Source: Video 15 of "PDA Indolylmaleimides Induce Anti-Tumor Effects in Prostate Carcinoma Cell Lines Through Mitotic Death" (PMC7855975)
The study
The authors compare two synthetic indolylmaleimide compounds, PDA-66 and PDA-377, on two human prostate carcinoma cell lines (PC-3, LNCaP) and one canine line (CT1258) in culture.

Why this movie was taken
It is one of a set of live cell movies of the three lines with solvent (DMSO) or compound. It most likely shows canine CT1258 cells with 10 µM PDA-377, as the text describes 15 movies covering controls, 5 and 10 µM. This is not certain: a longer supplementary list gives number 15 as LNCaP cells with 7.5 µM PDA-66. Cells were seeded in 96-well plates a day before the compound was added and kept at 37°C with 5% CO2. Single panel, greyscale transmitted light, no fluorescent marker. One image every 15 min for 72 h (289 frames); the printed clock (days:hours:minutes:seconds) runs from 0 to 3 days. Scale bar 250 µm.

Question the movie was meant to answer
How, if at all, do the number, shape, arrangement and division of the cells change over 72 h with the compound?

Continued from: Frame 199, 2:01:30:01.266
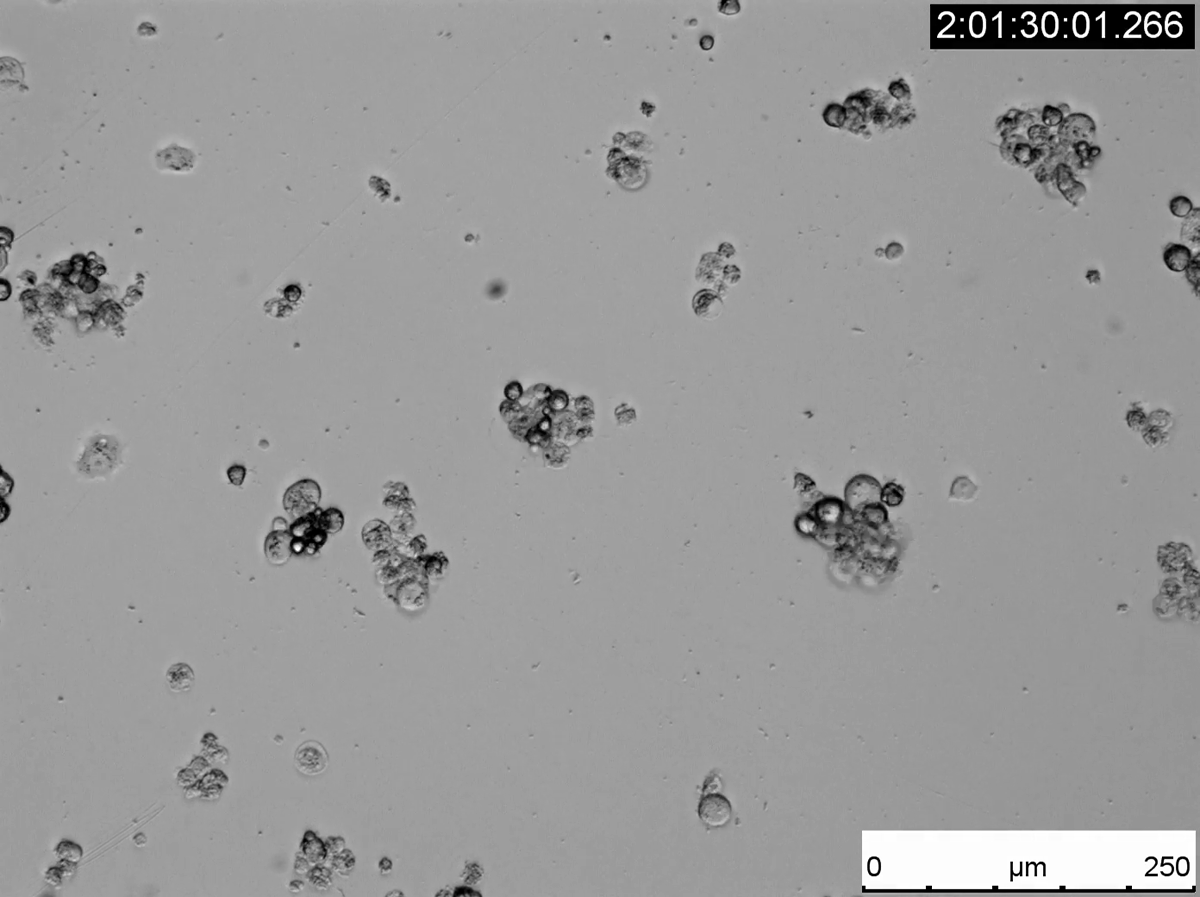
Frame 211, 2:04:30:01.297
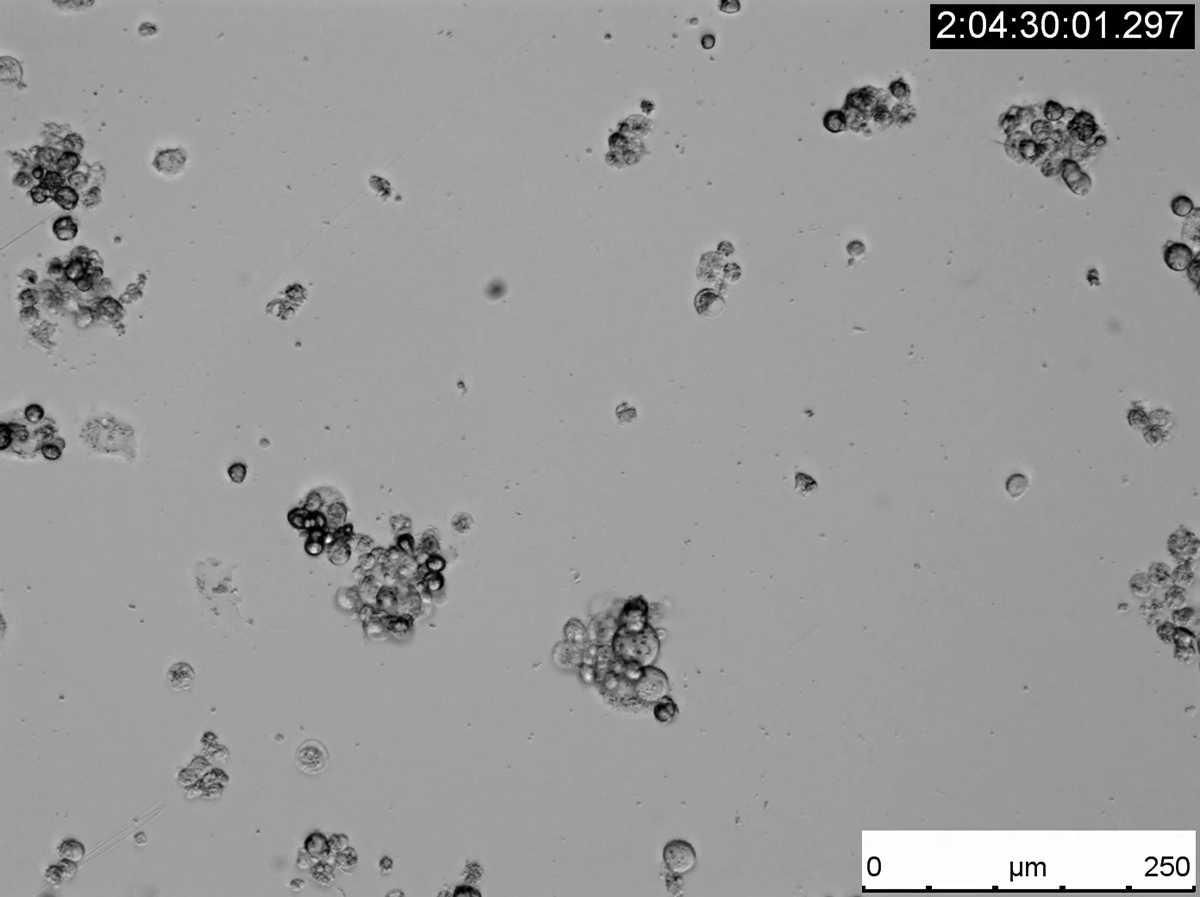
The surviving cells are still consolidating into larger aggregates, and merging and arrival from outside the view explain this growth without proliferation. The clump nearest the middle crawls down and left, joins the neighbouring granular column by 51:00, and the enlarged mass then touches the dark-cored cluster. A separate clump to the right travels about 200 µm the same way, thin spread sheet still at its margin and large round cells riding along undivided, while a dark, ragged cell once at its edge stays behind. At the left edge a whole group crawls in from about 50:00.

Aggregation is not total: a very thin, granular cell crawls out from the dark-cored cluster after 51:30. A lone angular cell also moves away and rounds up.

Two large, smooth cells probably die: one in the upper-central group collapses by 50:00, and one in the top-right cluster is replaced by a dark, knobbly body by about 51:30. This fits rupture or apoptosis. I see no clear division.

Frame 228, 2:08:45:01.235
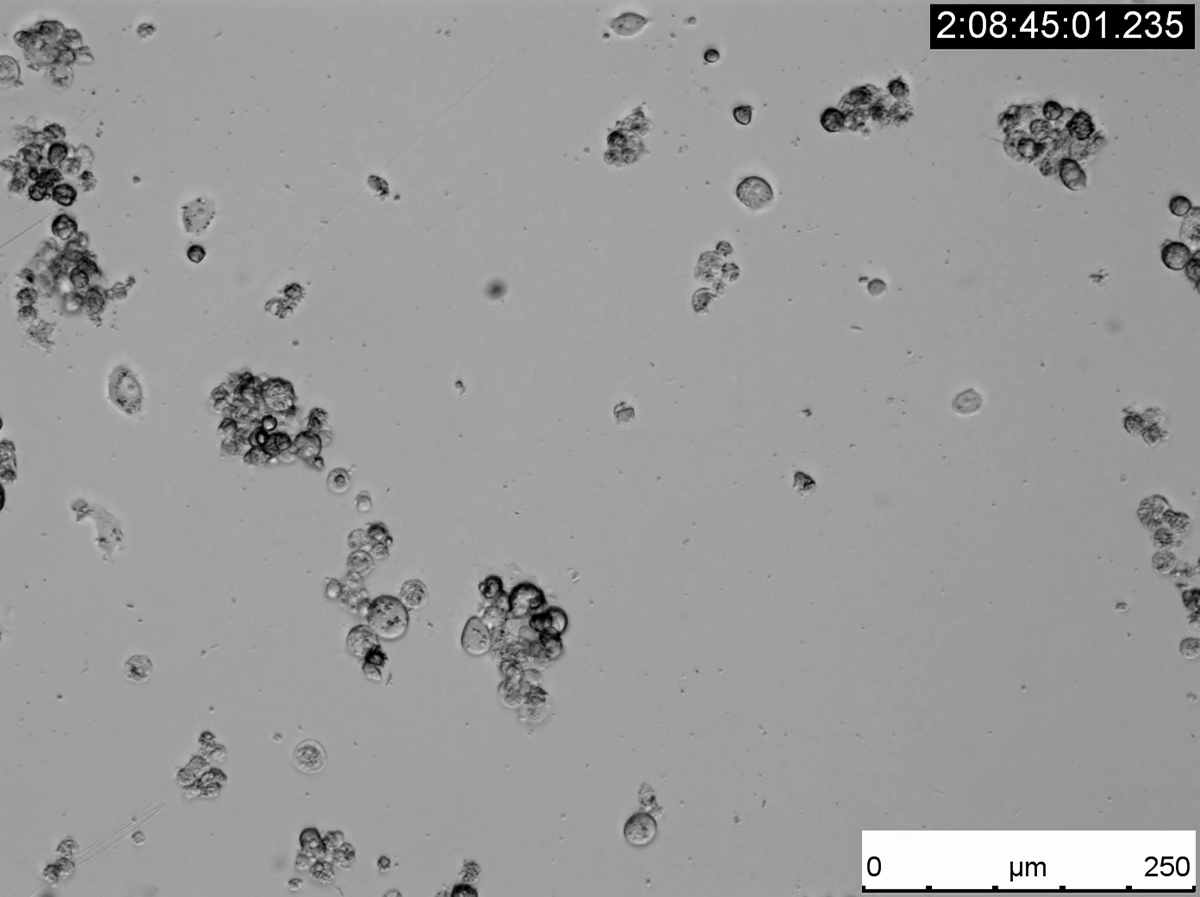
Traction now undoes the consolidation I described. Fusion of the two central groups completes by 53:15, but by 54:00 the mass is stretching apart, and by 54:30 it has split. The upper part crawls away behind a thin sheet, while the lower column with a giant round cell barely moves afterward and two round cells remain strung between them. The spread "engine" cells probably left with the upper part, and contacts between rounded cells are weak enough to break. I should have called that merger temporary.

The clump to the right travels about 80 µm left; its sheet appears on different sides in turn, so it keeps repolarizing. Its large rounded cells ride along undivided.

Compact cells move too: the lone dark cell travels about 170 µm upward, fast then slowing, by crawling or loose drift. A large cell enters from the top, leaves a small dark companion and rounds up. In the small upper-central group, a large smooth cell shrinks and turns granular, probably dying. I see no clear division.

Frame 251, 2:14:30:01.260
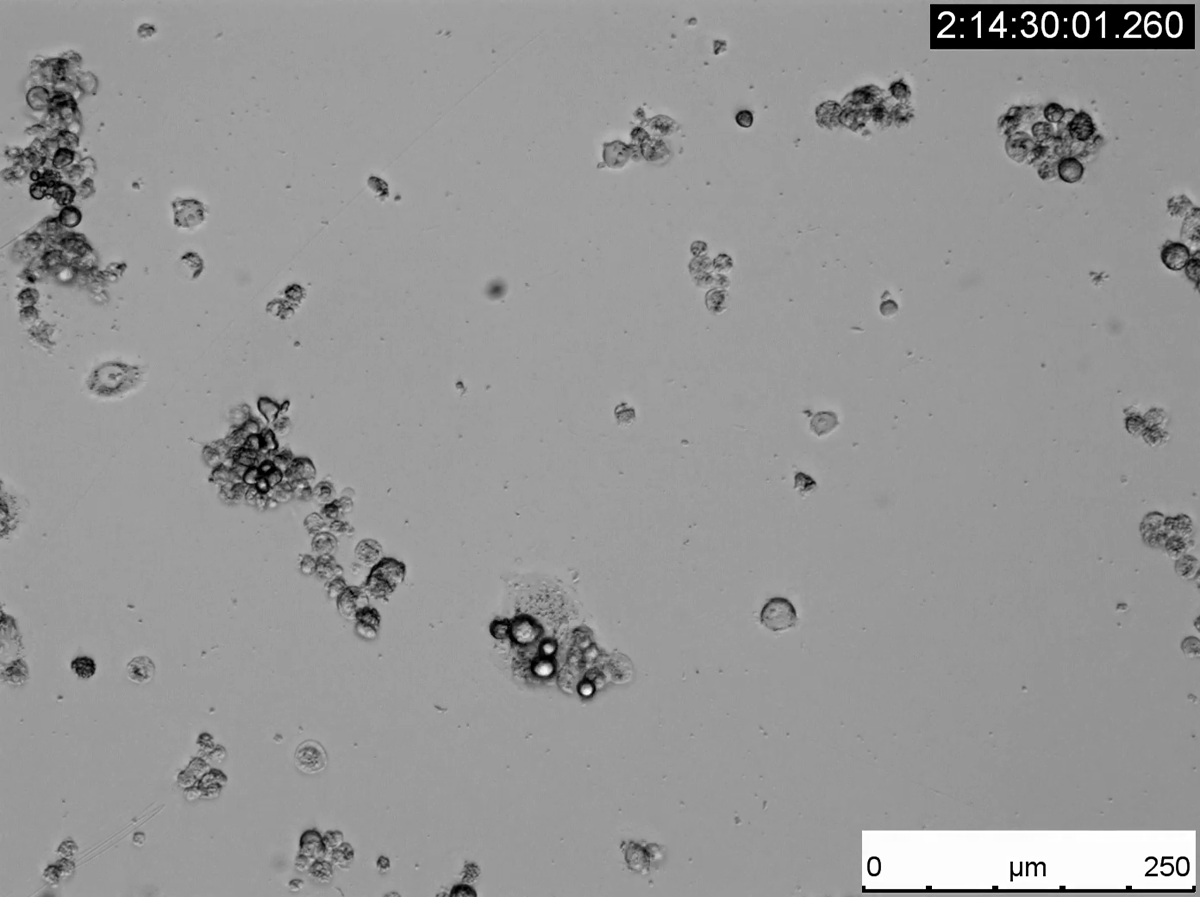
The surviving cells keep building and breaking contacts, while the giant round cell of the central column abruptly loses volume without dividing. It stays smooth and about 33 µm across to about 61:00 and looks briefly angular near 61:30. By 62:15 it is smaller and dark-edged, and by 62:30 it is crumpled. This fits death after prolonged mitotic arrest, or death of a polyploid, poorly attached cell, but a strong contraction could look the same, so its fate is open.

The cluster above reconnects to this column through the two strung round cells, so their separation was also temporary. A flat granular cell appears to enter this cluster by 57:45, re-emerges by 59:30 and crawls off. The neighbouring clump spreads a broad, granular sheet beneath its refractile round cells.

A large round cell passes through the small upper-central chain and continues downward, covering roughly 370 µm at a fairly steady pace, probably by amoeboid crawling. A long, thin-tailed cell reaches another small group by 62:30. At upper left, a granular cell leaves its dark partner as a shrunken crescent, probably dying. I see no clear division.

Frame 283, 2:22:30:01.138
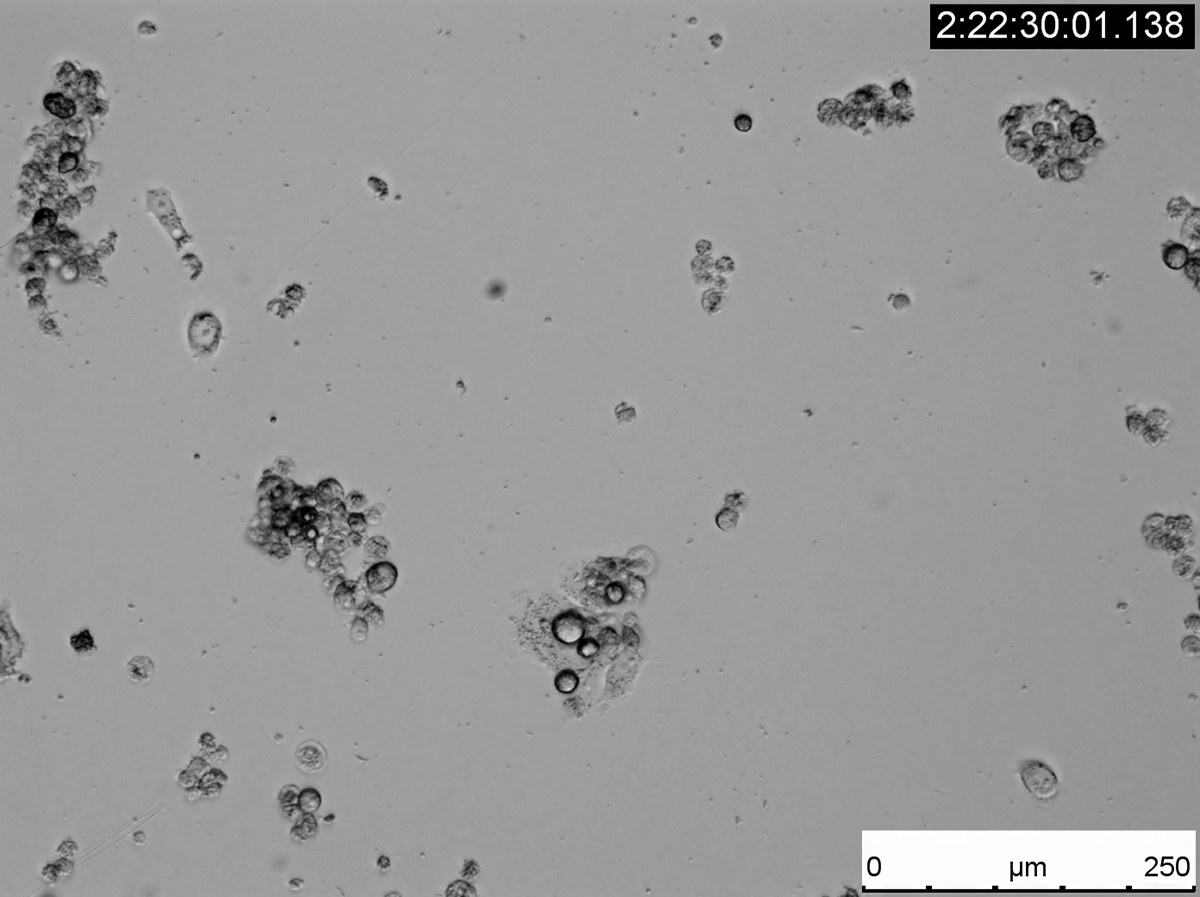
The surviving cells keep gathering through traction, while the crumpled giant cell of the central column settles into a dense, nearly unchanging sphere. It has a smooth outline again between about 63:15 and 65:30 and keeps it, undivided, but it is only about 24 µm across instead of about 33 µm and has darker edges. It may be contracted and alive, or dead and condensed; the outline alone cannot tell. The cluster above meanwhile draws in the strung cells and merges with that column.

In the neighbouring clump, the sheet shifts from side to side and leaves a retracting tail at 66:30. A granular cell from below joins by about 67:45, and by 69:15 the clump has spread into a broad disc carrying refractile round cells, in which a gap opens by 70:30. The large travelling cell changes course repeatedly and flattens to an oval, which favours crawling over drift. A pale cell tows a dark body back and forth.

The upper-central group leaves view, so its loss is not death. The lone dark cell at lower left, already granular, turns angular between 66:15 and 66:45, and two smooth cells in the top-right cluster become granular; all three are probably dying or dead. I see no clear division.

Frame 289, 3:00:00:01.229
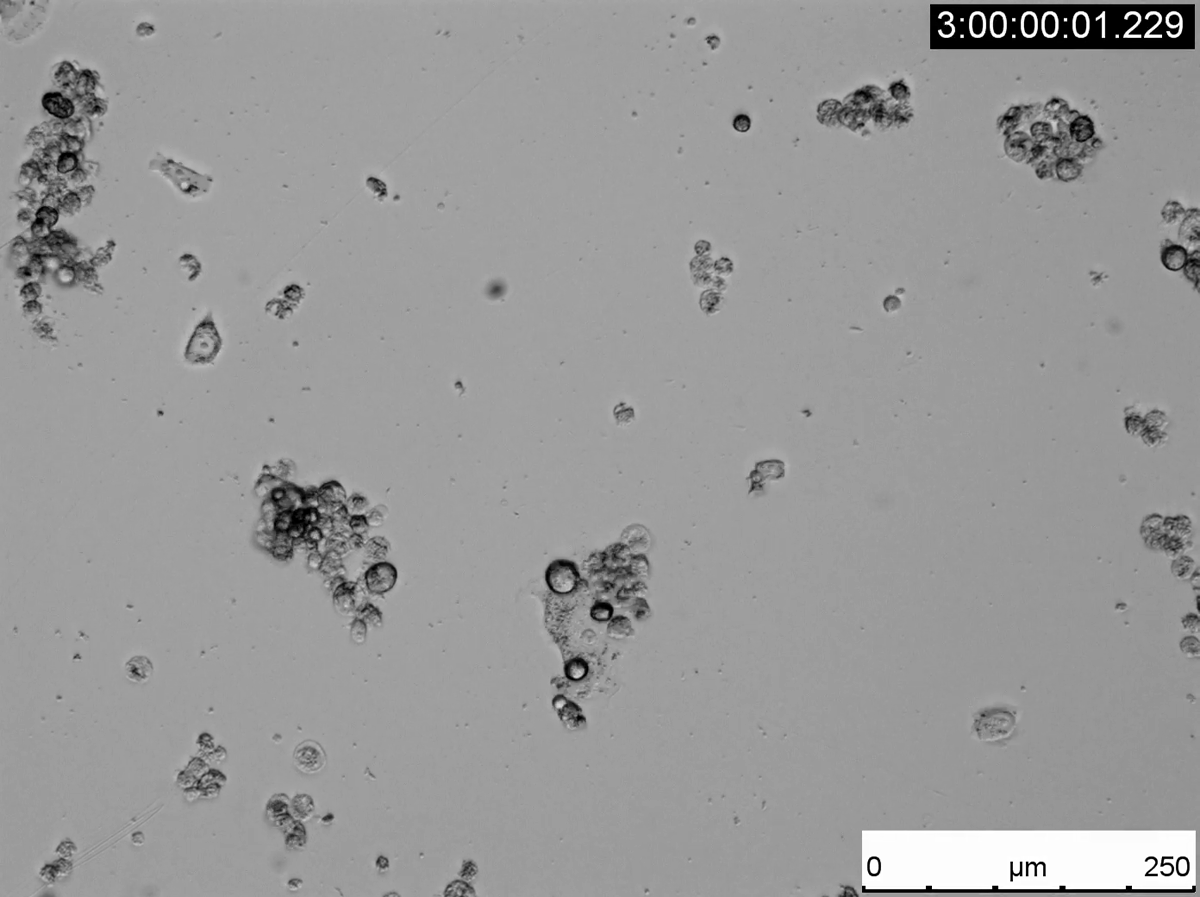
The surviving cells are still contractile and motile at 72 h. The gap in the central clump's sheet closes by 71:00, and the sheet narrows into a tapering strip. A thin cell at its lower margin contracts into a compact, refractile body by about 71:15 and is probably carried to the strip's tip, so spread cells still round up without dividing. The large round cell rides along undivided.

The cell towing a dark body flattens and crawls about 50 µm. At upper left, a long cell drops its contact with the crescent, recoils, then extends in a new direction, while the oval below spreads to a point.

In the lower-left group, a smooth round cell abruptly turns pale and granular between 70:45 and 71:00, probably rupturing. The dark angular cell falls apart between 70:45 and 71:30, leaving only scattered fragments.

After the first hour of the movie I saw no clear division to 72 h. Blocked proliferation with uneven death is plausible, but attributing it to the compound needs the DMSO control.

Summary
Prostate carcinoma cells, probably canine CT1258, grip plastic through adhesions, pull with actomyosin and hold neighbours by cell-cell contacts; here these functions outlast growth. At 0 h the cells are scattered, some flat and many round, and one cell completes division within the first hour. Many spread during the first 1.5 to 3 h, but others round up abruptly from about 0:30, and from 2 to 3 h islands draw in and heap into clusters. A blebbing cell appears within the first hour, dark knobbly cells multiply from about 5 h, and further probable deaths continue until about 71 h, consistent with apoptosis or rupture. Survivors stay active: thin, spread cells haul rounded and dead partners, so groups fuse, split and reverse course (22 to 54 h). By 49.5 h most remaining cells sit in a few aggregates with bare plastic between them. At 72 h one clump still spreads a thin sheet, while several dark groups have barely moved for a day. Some round cells later flatten or crawl, others stay round for many hours and die.

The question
The movie answers this partly. Number: scattered cells become far fewer, and the area they cover falls from about 26% of the field (29% at 1.5 h) to 20% at 14 h and 17% at 72 h, through death, rounding, heaping and movement out of view; overlap in clumps prevents an exact count. Shape: flat, polygonal cells largely give way to round, granular or shrunken ones, with some spread cells persisting (22:15, 37:45 and 72 h). Arrangement: scattered cells and small islands become isolated, compact aggregates (49:30, 72 h). Division: one dumbbell cell separates into two flat daughters by 1 h; I saw no clear division after that, although 15-minute intervals and overlap could hide some. Published DMSO-treated CT1258 cells grow fast over 72 h in the same kind of assay (PMC6888667), so blocked proliferation is likely. Mitotic arrest is not shown without a DNA or spindle marker. The matching DMSO movie was not compared, and line and compound are uncertain, so I cannot attribute these changes firmly to the compound.

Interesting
1. A few spread cells appear to haul whole groups, including dead cells (22:15, 37:45, 72 h). Aggregation may thus depend on a motile minority rather than general stickiness. I am fairly confident of the hauling, less so of the minority's role. Test: mosaic actin labelling, traction microscopy, and myosin or cadherin inhibition.

2. Flat cells round up in 15 to 30 min and then fail to divide. One at the lower left rounds by 0:45, stays smooth, round and about 20 µm across until about 46 h, then turns granular in place. Very large round cells also persist, and one shrinks from about 33 to 24 µm after crumpling at 62:30. This could be mitotic arrest ending in death, or lost adhesion; the giants could be polyploid, fused or swollen, and some were present at 0 h. An antimitotic compound gave aggregated, rounded and enlarged multinucleated cells in these lines (PMC6888667). Test: track histone and tubulin reporters, measure DNA content, and mix two labelled populations to detect fusion.

3. Very small crawlers move alone at 37:45, one probably released when a strand between groups broke. They could be enucleate fragments or small cells. I am confident they move, unsure what they are. Test: live nuclear and membrane dyes, with DMSO controls.

